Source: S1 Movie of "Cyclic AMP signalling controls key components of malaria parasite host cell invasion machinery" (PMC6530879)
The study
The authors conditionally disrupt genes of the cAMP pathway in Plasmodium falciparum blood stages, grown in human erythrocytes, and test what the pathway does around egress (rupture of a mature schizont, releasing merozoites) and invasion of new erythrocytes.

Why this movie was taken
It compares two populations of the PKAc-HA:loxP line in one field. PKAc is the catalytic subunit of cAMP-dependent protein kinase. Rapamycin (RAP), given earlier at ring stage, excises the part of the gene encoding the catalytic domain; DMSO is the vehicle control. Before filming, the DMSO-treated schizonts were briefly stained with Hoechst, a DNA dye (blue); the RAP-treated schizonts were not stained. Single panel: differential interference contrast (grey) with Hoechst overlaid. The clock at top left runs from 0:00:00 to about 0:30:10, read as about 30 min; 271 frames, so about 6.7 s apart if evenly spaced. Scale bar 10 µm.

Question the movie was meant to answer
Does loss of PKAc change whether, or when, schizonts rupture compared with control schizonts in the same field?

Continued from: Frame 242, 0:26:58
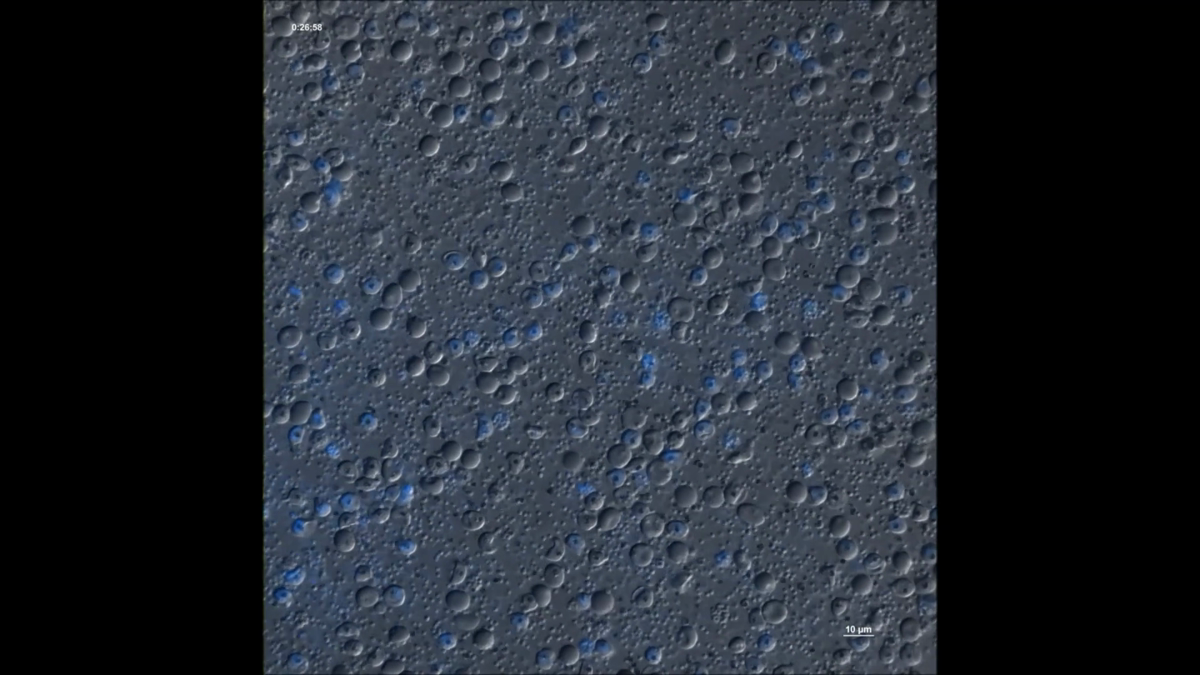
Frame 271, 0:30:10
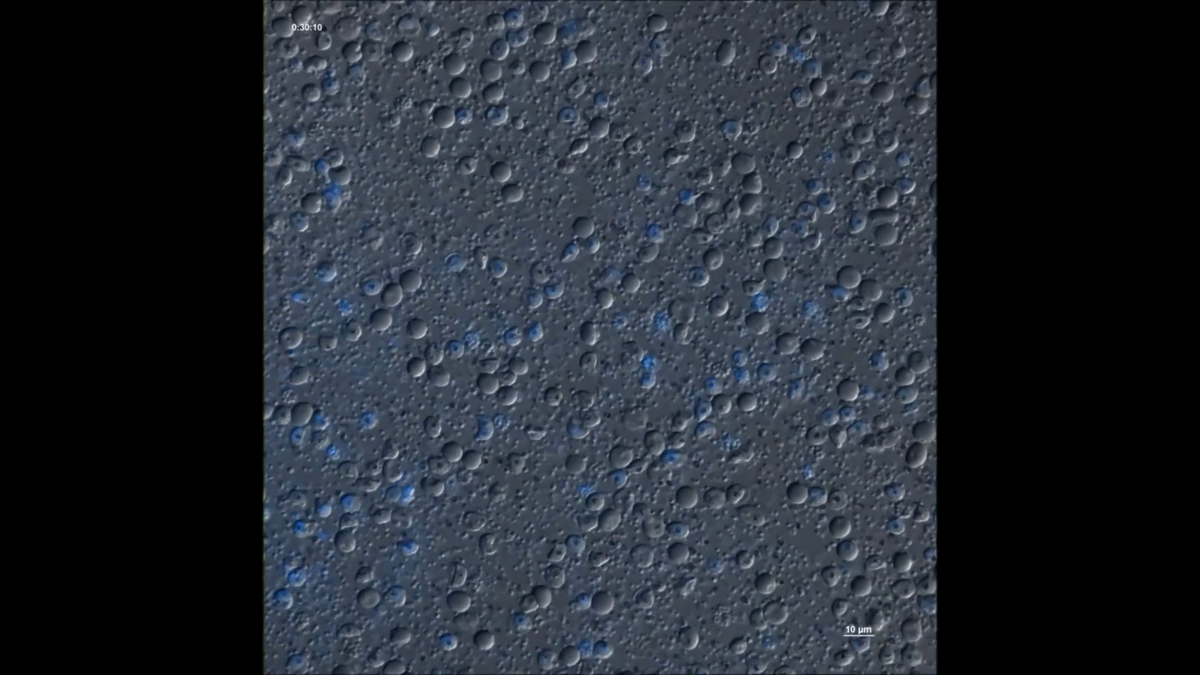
Egress continues at a low rate in both populations to the end of the movie, as the tail of the wave. In the upper left of centre, the middle of three neighbouring stained controls is intact at about 27:45 and gone by 28:05. One of its partners has become granular by 30:10, probably through rupture. Several other stained schizonts right of centre are also lost over the interval, while one control cluster at the left stays compact throughout, so dispersal still lags rupture variably. An unstained, pigmented cell near the erythrocyte chain also disappears by 28:05. It was probably a RAP-treated schizont rupturing late.

Overall, the movie supports PKAc being dispensable for erythrocyte rupture, and its loss does not delay egress. Among followed cells that were lost, half of the unstained ones had gone by about 12.3 min and half of the stained ones by about 15.4 min. Controls therefore ruptured about 3 min later, although unequal maturity or Hoechst could produce that difference. In another study, conditional loss of PKAc left egress normal but blocked most invasion (PMC6786871). Many smooth erythrocytes persist beside abundant merozoites with no resolved entry, so a role in invasion needs a separate test.

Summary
Each *P. falciparum* schizont packs its merozoites inside a vacuole within an erythrocyte. In other work, PKG triggers SUB1 release (PMC3649973), the vacuole membrane breaks, and the erythrocyte membrane tears minutes later. cAMP activates PKAc, and RAP treatment tests whether egress needs it.

At 0:00 most schizonts of both populations are intact. An unstained, probably PKAc-depleted schizont ruptures by about 0:20, several more by 5:10, when a Hoechst-stained control is also turning granular. Egress accelerates by 9:00, and at 12:45 loose merozoites cover much of the field. Unstained ruptures are most frequent between 9:00 and 12:45, control ruptures between 12:45 and 15:50. The rate then falls to about a sixth of its peak, with some schizonts still rupturing at 27:30–28:05. By 30:10 about two thirds of the stained cells followed are gone, while a minority of stained and some unstained pigmented cells persist. About nine in ten smooth, probably uninfected erythrocytes also remain, so the losses reflect parasite egress rather than general lysis. Many merozoites scatter within a minute or so, but some clusters stay compact for much longer.

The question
Largely answered for rupture, only partly for timing. Loss of PKAc does not prevent rupture: unstained schizonts open at about 0:20, between 2:40 and 3:20, between 7:05 and 7:45, and widely between 9:45 and 12:45, too many for incomplete excision to be a likely explanation. Controls rupture in the same wave, clearly by 7:45, 13:45 and 17:00. Nor does the loss delay egress. Among followed cells that were lost, half of about 160 unstained ones had gone by 12.3 min and half of about 170 stained ones by 15.4 min, a difference of about 3 min (95% range 2–4 min) seen in all parts of the field. This is one field with one dye arrangement, so the earlier rupture cannot be assigned to PKAc loss: unequal maturity, or slowing of controls by Hoechst or its illumination, would look the same. In another study, conditional loss of PKAc left egress normal but reduced invasion sharply (PMC6786871).

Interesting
1. Some clusters hardly disperse. Two granular stained clusters right of centre are recognisable from 0:00 to 30:10, one of them loosening late, and an unstained cluster beside the lower clearing stays compact from 0:45 to at least 19:10, so this does not depend on PKAc. Residual membrane or incomplete merozoite separation could hold them together. I am confident of the persistence, not the cause. Membrane dyes with high-speed imaging, or electron microscopy, could test this.

2. A minority of schizonts remain intact through the wave, up to about a third of the stained cells followed. They could be immature, damaged by Hoechst, or blocked before SUB1 release. The matching unstained fraction is unknown, because uninfected erythrocytes are mixed in. Confidence is moderate. Swapping the dye between populations would test both this and the 3 min lag; staging nuclei, following cells longer and assaying SUB1 substrate cleavage would separate the causes.

3. Smooth erythrocytes stay mostly smooth among abundant merozoites, with no resolved entry, although control merozoites should be competent. Poor contact, filming conditions or limited resolution could explain this; confidence in an invasion failure is low. In other work only about 12% of tracked control merozoites invaded, against 1.4% without PKAc (PMC6786871), so entry would be rare even in controls. Filming each population separately at higher magnification and counting attachment, erythrocyte deformation and new rings would test it.

